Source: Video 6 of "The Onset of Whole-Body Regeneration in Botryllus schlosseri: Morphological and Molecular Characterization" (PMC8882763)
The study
Botryllus schlosseri is a colonial tunicate whose small individuals (zooids) sit in a shared soft matrix, the tunic, and are connected by blood vessels with blind tips called ampullae. The authors cut away all zooids and buds by microsurgery and study how whole-body regeneration begins.

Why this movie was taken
It is part of a set of time-lapses following the area near the cut in living colonies, some of which were later fixed and examined by microscopy. It is a single view, digitally enlarged from macro-lens photographs of the colony at 18°C in filtered seawater, with no fluorescent marker. One photograph was taken every 5 min; the film covers about 0 to 22 h after injury. The white arrowhead marks a piece of tissue left over after surgery. No scale bar is visible in the frames supplied.

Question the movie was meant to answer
What happens to the left-over tissue and to the surrounding vessels and tunic during the first day after surgery?

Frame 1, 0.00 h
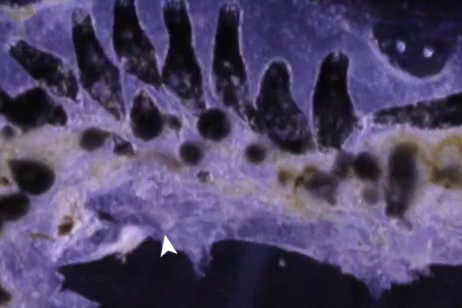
The colony's vascular system is now on its own: surgery has aimed to remove every zooid and bud, and with them the hearts, feeding organs and gonads, leaving tunic, vessels and ampullae. The tunic is a cellulose-containing extracellular matrix populated by scattered cells. Through it run vessels with a wall one epithelial cell thick, which normally carry hemocytes between zooids. From other work, pumping ampullae keep blood flowing without hearts. Whether this species can build a new body from vessels alone is disputed: earlier reports say so, but in one later study a new zooid came from bud tissue overlooked at surgery (PMC8675491). That makes a left-over piece worth watching.

Here a row of elongated ampullae still extends blind tips away from the wound into intact tunic. Their dark, mottled bodies probably reflect pigment cells and other hemocytes packed inside. The rounded dark profiles near their bases are probably ampullae or vessels at other depths or seen end-on. Nearer the cut, the tunic is ragged and cloudy, with notches and loose projections that suggest a fresh, unsealed edge. The arrowhead indicates left-over tissue at this margin, a faint, pale, rounded patch whose identity and viability cannot be judged from one frame; the pigmented patches nearby may also be remnants.

The movie will test whether that remnant persists, shrinks or is cleared, and how vessels and tunic reorganize. Flow and contraction cannot yet be assessed.

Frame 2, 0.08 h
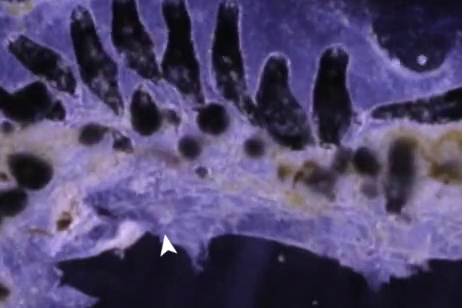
The colony tissue near the cut holds its form over these first five minutes. Ampullae, deeper vessel profiles, pigmented remnants and the torn tunic edge all keep their relative positions, and their slight common displacement is a shift of the whole piece or the view, not wound contraction. The tunic margin keeps the same notches and hanging projection, so its matrix neither recoils nor visibly seals at this timescale. The left-over tissue by the arrowhead has neither shrunk nor been cleared.

The ampullae remain dark and distended, which argues against large-scale blood loss from these vessels during the interval. Their cut connections have probably already closed, perhaps by constriction of the vessel wall or hemocyte clotting, but no closure is visible here. Ampullar pulsation, known from other work to be faster than this sampling, could be under way without showing as a trend between two photographs.

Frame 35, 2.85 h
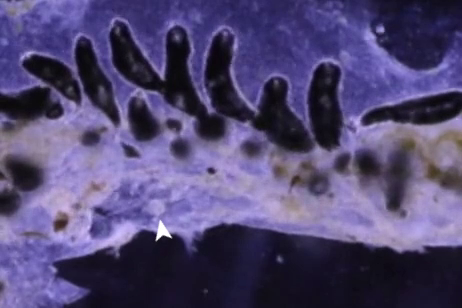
The vasculature and tunic are now drawing together after the injury. The ampullae shorten and several bend, their tips withdrawing toward their bases while the far tunic opening stays almost still, so this is more than the drift of the whole piece noted earlier. Retraction continues throughout, faster before about 1.5 h than after. Contraction of the actin-rich vessel epithelium and loss of pressure after heart removal could both contribute. The ampullae stay dark, so they still hold hemocytes. Some neighbouring bases now look closer or joined, though overlap could explain this.

The cut tunic pulls in over the same period, and its ragged lobe on the right shrinks into a smoother, denser margin. The matrix is probably compacting, perhaps pulled by contractile tunic cells or the shortening vessels; sealing is not shown.

A brownish strand lying below the vessel bases also moves. From about 1.2 h it shifts away from its original site and shortens into a compact pigmented clump, which nearly reaches the pigmented remnant left of the arrowhead. It may be torn tissue pulled in by a contracting attachment, or pigmented cells moving along a collapsing channel.

By the arrowhead, the left-over tissue persists and by 2.85 h is a clearer, rounder pale body, possibly cells rounding up. Its fate remains open.

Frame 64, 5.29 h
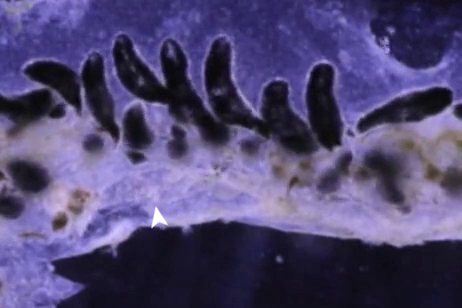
The left-over tissue is breaking up and is no longer a recognisable body. Its pale, rounded mass stays clear until about 3.9 h, turns granular between about 4.2 and 4.5 h, and then only faint granular material remains above the arrowhead. This fast loss suggests cell death and fragmentation, perhaps with phagocytic hemocytes or tunic cells taking up debris, though dispersal or burial under cloudy tunic is possible. The earlier suggestion of cells rounding up would fit a dying remnant. The condensed pigmented clump, by contrast, settles against the older pigmented remnant and stays compact. A small dark body between remnant and ampullae loses its form after about 4.7 h while dark specks appear beside it, perhaps hemocytes escaping from a closed vessel fragment.

The vasculature keeps condensing, more slowly than at first. Several ampullar tips withdraw further, and two small rounded profiles near the bases come into contact, as do larger ones on the right. Vessels may be fusing, but overlap cannot be excluded. The cut tunic nearly pauses, its edge advancing at about a fifth of its initial rate. It becomes smoother as its hanging projection shortens, consistent with residual compaction of the matrix.

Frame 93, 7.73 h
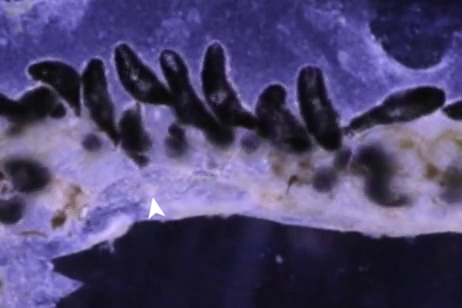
The colony's vessels are now reshaping as well as retracting. On the right, a deep vessel that began as a broad upper part with a narrow lower arm becomes, by about 6.5 h, an evenly wide, curved tube whose lower end then hooks sideways. Hemocytes may be filling a collapsed lumen while the epithelial wall bends or extends. The ampulla above tapers into a thin stalk reaching the small dark junction beside its neighbour, which suggests a reopened or stretched connection. Near the arrowhead, a short ampulla and the dark fragment below it look continuous by 7.73 h. Fusion is not proven: two profiles beside the curved vessel, touching earlier, become more distinct as one rounds up.

The cut tunic edge starts moving again, advancing more than twice as fast as in the previous interval while the far opening holds, so compaction comes in at least two phases. Most ampullar tips withdraw a little further. The dark specks first spread into short, branching streaks at about 5.6 h, then fade by about 6.2 h, as if released blood cells had entered fine clefts or vessels before dispersing. The left-over tissue does not re-form as a smooth body, but a small pale granular cluster stands out at its former place from about 6 h, so clearance is incomplete or other cells have gathered there.

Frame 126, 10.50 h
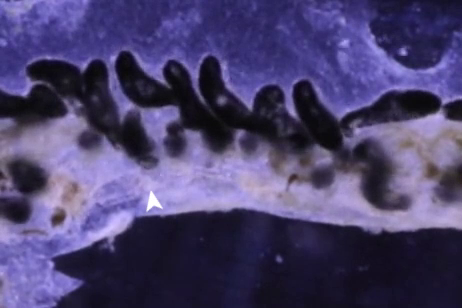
The vessels keep retracting and now redistribute their contents. Most tips withdraw gradually toward their bases while the cut tunic edge creeps toward them and the far opening holds, so the intervening tissue is still compacting, without a new rapid phase.

In the rightmost large ampulla, the thin stalk thickens into a broader, mottled base, while the dark contents concentrate distally. By about 10 h it has a swollen tip and a hooked proximal end. Hemocytes have probably been packed toward the tip as the wall reshaped. The apparent connection through its stalk is now less convincing. A shorter ampulla nearby becomes paler in its middle, also suggesting shifting blood cells, and the neighbouring base now meets or overlaps it. The deep curved vessel's lower hook thickens and its upper end bends more tightly, so its wall remains mobile.

Near the arrowhead, the short ampulla meets its neighbour's base and its lower end becomes a pale, dark-rimmed profile, perhaps a partly emptied lumen. The left-over tissue does not reappear.

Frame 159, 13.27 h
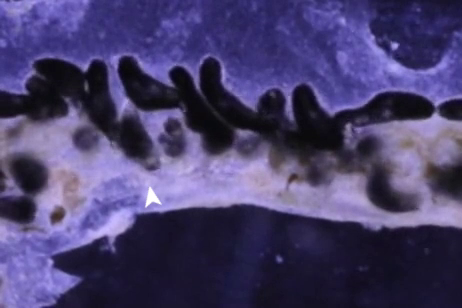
The vessels are now merging or crowding together at their bases, while overall retraction has slowed to a creep and the cut edge comes nearly to rest by the end. The ampulla left of the rightmost one starts as a slim tube, then its base broadens steadily from about 11.4 h until it forms one dark mass with its left neighbour. The rightmost ampulla's stalk now runs into this mass, so the connection I doubted at 10.5 h looks plausible again. Hemocytes are probably pooling in a shared or closely pressed lumen, though overlap cannot be excluded. Pale granules gather in the angle below the stalk, perhaps cell debris or aggregated hemocytes. Beyond the deep curved vessel, another large vessel darkens and widens at the edge of the view, as if filling with blood cells or moving in.

The deep curved vessel reshapes late: its middle thins between 12.8 and 13.3 h, leaving a rounded upper part and a swollen lower crescent. Local constriction or emptying would fit; actual separation is unproven. A rounded profile beside it fades, and the small paired profile right of the arrowhead becomes lobed.

The left-over tissue remains unrecognisable, and the pale-rimmed end of the short ampulla shrinks.

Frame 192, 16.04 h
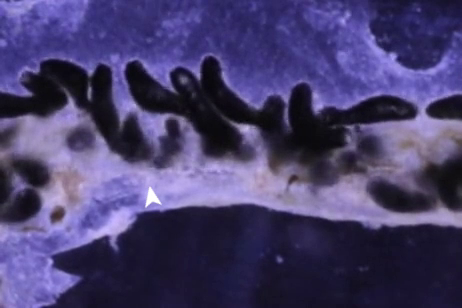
The vessels keep remodelling although the cut tunic edge has stopped advancing, so vessel movement now looks largely independent of wound compaction. The deep curved vessel's lower crescent clears its rounded upper part by about 14.6 h, then straightens into a plump, closed-looking tube. This strengthens the case for separation, probably by pinching of the epithelial wall, although an emptied, transparent bridge could remain. The large vessel on the right keeps darkening and spreads toward the tube's far end, probably by filling with hemocytes as well as moving.

The rightmost ampulla's tip withdraws steadily while the facing ampulla advances more slowly, so the gap between them shifts and nearly doubles. Its proximal stalk darkens and thickens, suggesting hemocytes move toward the base. Another ampulla develops a pale patch near its tip from about 14.8 h, probably a local thinning of its packed blood cells.

Near the arrowhead, the lobed profile first rounds up, then elongates; its lower end meets or overlaps a small body from beneath the short ampulla. The left-over tissue stays unrecognisable.

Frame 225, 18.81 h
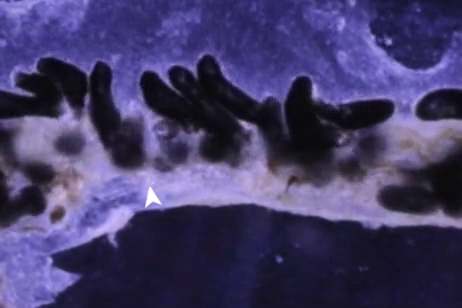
The vessels are still remodelling beside a motionless cut edge, but they no longer all retract. The rightmost ampulla becomes shorter, plumper and more evenly dark as its tip withdraws and the facing ampulla advances, while the upright ampulla at its base lengthens slightly. Blood is probably being redistributed between them, with wall contraction in one and extension in the other; a shared lumen is plausible but unproven, since a thin pale cleft still shows along the stalk. The ampulla whose tip had paled darkens again, supporting temporary thinning of its packed hemocytes rather than permanent loss.

Near the arrowhead, the elongated profile narrows into a small upper part and a rounded lower one by about 17.5 h. The upper part then alternates between a compact dark form and a wider, pale-centred, dark-rimmed one, sometimes from one photograph to the next. It behaves like a contractile vessel segment that squeezes and refills, photographed too seldom to give its rhythm; steady emptying is not shown. Beside it, the short ampulla's base broadens against its neighbour.

The large vessel on the right widens further, and the separated deep tube reaches or overlaps it, perhaps before fusing with it. The left-over tissue does not reappear.

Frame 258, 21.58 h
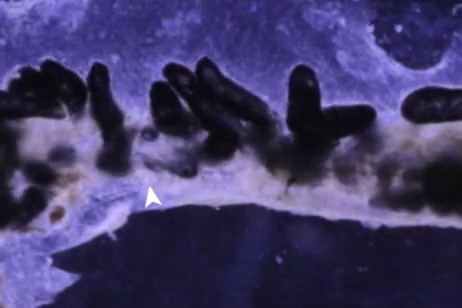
Some vessels near the arrowhead are now separating into smaller compartments while others become more continuous. The small dark-rimmed vesicle keeps switching between dense and pale-centred forms without a clear trend, so it looks more like a contracting segment than one steadily regressing. Below it, the rounded profile and small body become a ragged, partly pale crescent, probably through collapse or joining. The ampulla just above shortens into a plump oval, and a cleft opens along its neighbour from about 19.7 h, so their merging looks less secure; some earlier contact may have been overlap. Left of the arrowhead, the step between ampulla and base smooths, suggesting one continuous lumen.

The upright ampulla lengthens further as its partner at the shared base shortens, which fits continued blood redistribution. The deep tube shortens against the large vessel on the right, and its free end turns pale and frayed from about 20.3 h. Dark profiles then appear above it, and by 21.6 h a strand runs down to the tube, giving a ring around a pale centre. The two vessels may be fusing and forming a loop, or separate vessels at different depths may overlap.

The cut edge stays still and the left-over tissue never re-forms. The margin is compacted and the vasculature still mobile, without a recognisable new body.

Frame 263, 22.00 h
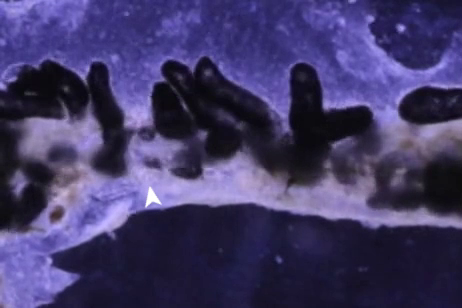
The vessel profile near the arrowhead is breaking up further. The ragged crescent thins at its middle and, between about 21.7 and 21.8 h, resolves into a small body above the arrowhead and a larger lobe, which are still apart at 22 h. This weakens my suggestion that its two parts had joined, though the separate state rests on very few photographs. A small vessel segment is probably collapsing and pinching apart as its epithelium contracts or dies, although a transparent bridge emptied of hemocytes could remain. The larger lobe keeps a hazy extension toward the ampullar bases, so it may still be connected to them.

The small sphere above still alternates between denser and paler-centred, as shifting blood cells or contraction of its wall would cause. On the right, the ring between the deep tube and the large vessel remains, so a vascular loop stays possible. At the far left, one ampullar tip ends pale and thinly rimmed, probably emptied of hemocytes, but this is too brief to call a trend.

The cut edge holds still, the left-over tissue remains unrecognisable, and no new body is visible at 22 h.

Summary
A *Botryllus* colony stripped of zooids and buds keeps its tunic and a vascular network whose thin epithelium encloses hemocytes. From other work, ampullar pumping keeps blood flowing without hearts, and vessels in this species regress and then re-extend over about 24 h; whether vessels alone can build a new body is disputed, because overlooked bud tissue can do it (PMC8675491).

In the movie, vessels and tunic first drew together. Ampullae shortened and bent, fastest in the first 1.5 h, but most kept withdrawing for hours, many until about 12 to 15 h. The cut tunic compacted from a ragged edge into a smooth, dense margin: it pulled in quickly until about 2.85 h, nearly paused until about 5.3 h, advanced again, and had all but stopped by about 13 h. A brownish strand condensed into a clump beside the pigmented remnant within about 3 h. The marked left-over tissue lost its compact form between about 3.9 and 4.5 h.

The vessels continued remodelling. Their bases crowded or merged from about 11 h, a deep vessel apparently split by about 14.6 h, a large vessel filled or spread beside it, and some ampullae lengthened again as others shortened. Small profiles near the arrowhead separated, fluctuated and partly broke up from about 17.5 to 22 h. Contractile epithelium and shifting hemocytes probably drove these changes. No new body was recognisable by 22 h.

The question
The movie answers this partly. It shows clearly that the cut tunic smooths and advances in two phases (0 to 2.85 h and 5.29 to about 13 h), then holds still (16.04 to 22.00 h), while the vessels retract, crowd together and keep reshaping. The left-over tissue, pale from the start, is clearly rounded by 2.85 h, breaks into granules and is unrecognisable by 5.29 h, although a small pale granular cluster marks its place for some hours. Death and clearance are probable, but burial in cloudy tunic, dispersal or incorporation into neighbouring tissue remain possible. The arrowhead moves with the margin, and vessel profiles later lie above it, so following the remnant's identity is uncertain. Vessel fusion and separation cannot be distinguished reliably from overlap, and epithelial sealing is not shown.

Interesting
First, the upright ampulla on the right withdraws its tip until about 12 to 15 h and regains most of that extent by 22.00 h, while its neighbour at the shared base shortens strongly. Blood may be moving between connected lumens, or this may be the start of the known re-extension. I am confident of the shape changes, less so of the exchange. Fluorescent tracer injection and faster imaging would test it.

Second, the deep curved vessel appears to divide, then one piece shortens against a large vessel and a ring forms between them. The epithelium may pinch and refuse to make new circuits. Confidence is moderate to low. Confocal z-stacks of labelled epithelium and dye passage would separate fusion from overlap.

Third, a compact orange-brown spot left of the arrowhead persists to 22.00 h although the marked tissue loses its form within hours. The clump that joins it from the brownish strand also lasts, but fades and spreads from about 13 h. Clearance may be selective, or the pigment may simply resist degradation. The spot's persistence and the clump's arrival are clear; the causes are guesses. Viability dyes, cell-death staining and phagocyte labelling could distinguish these.

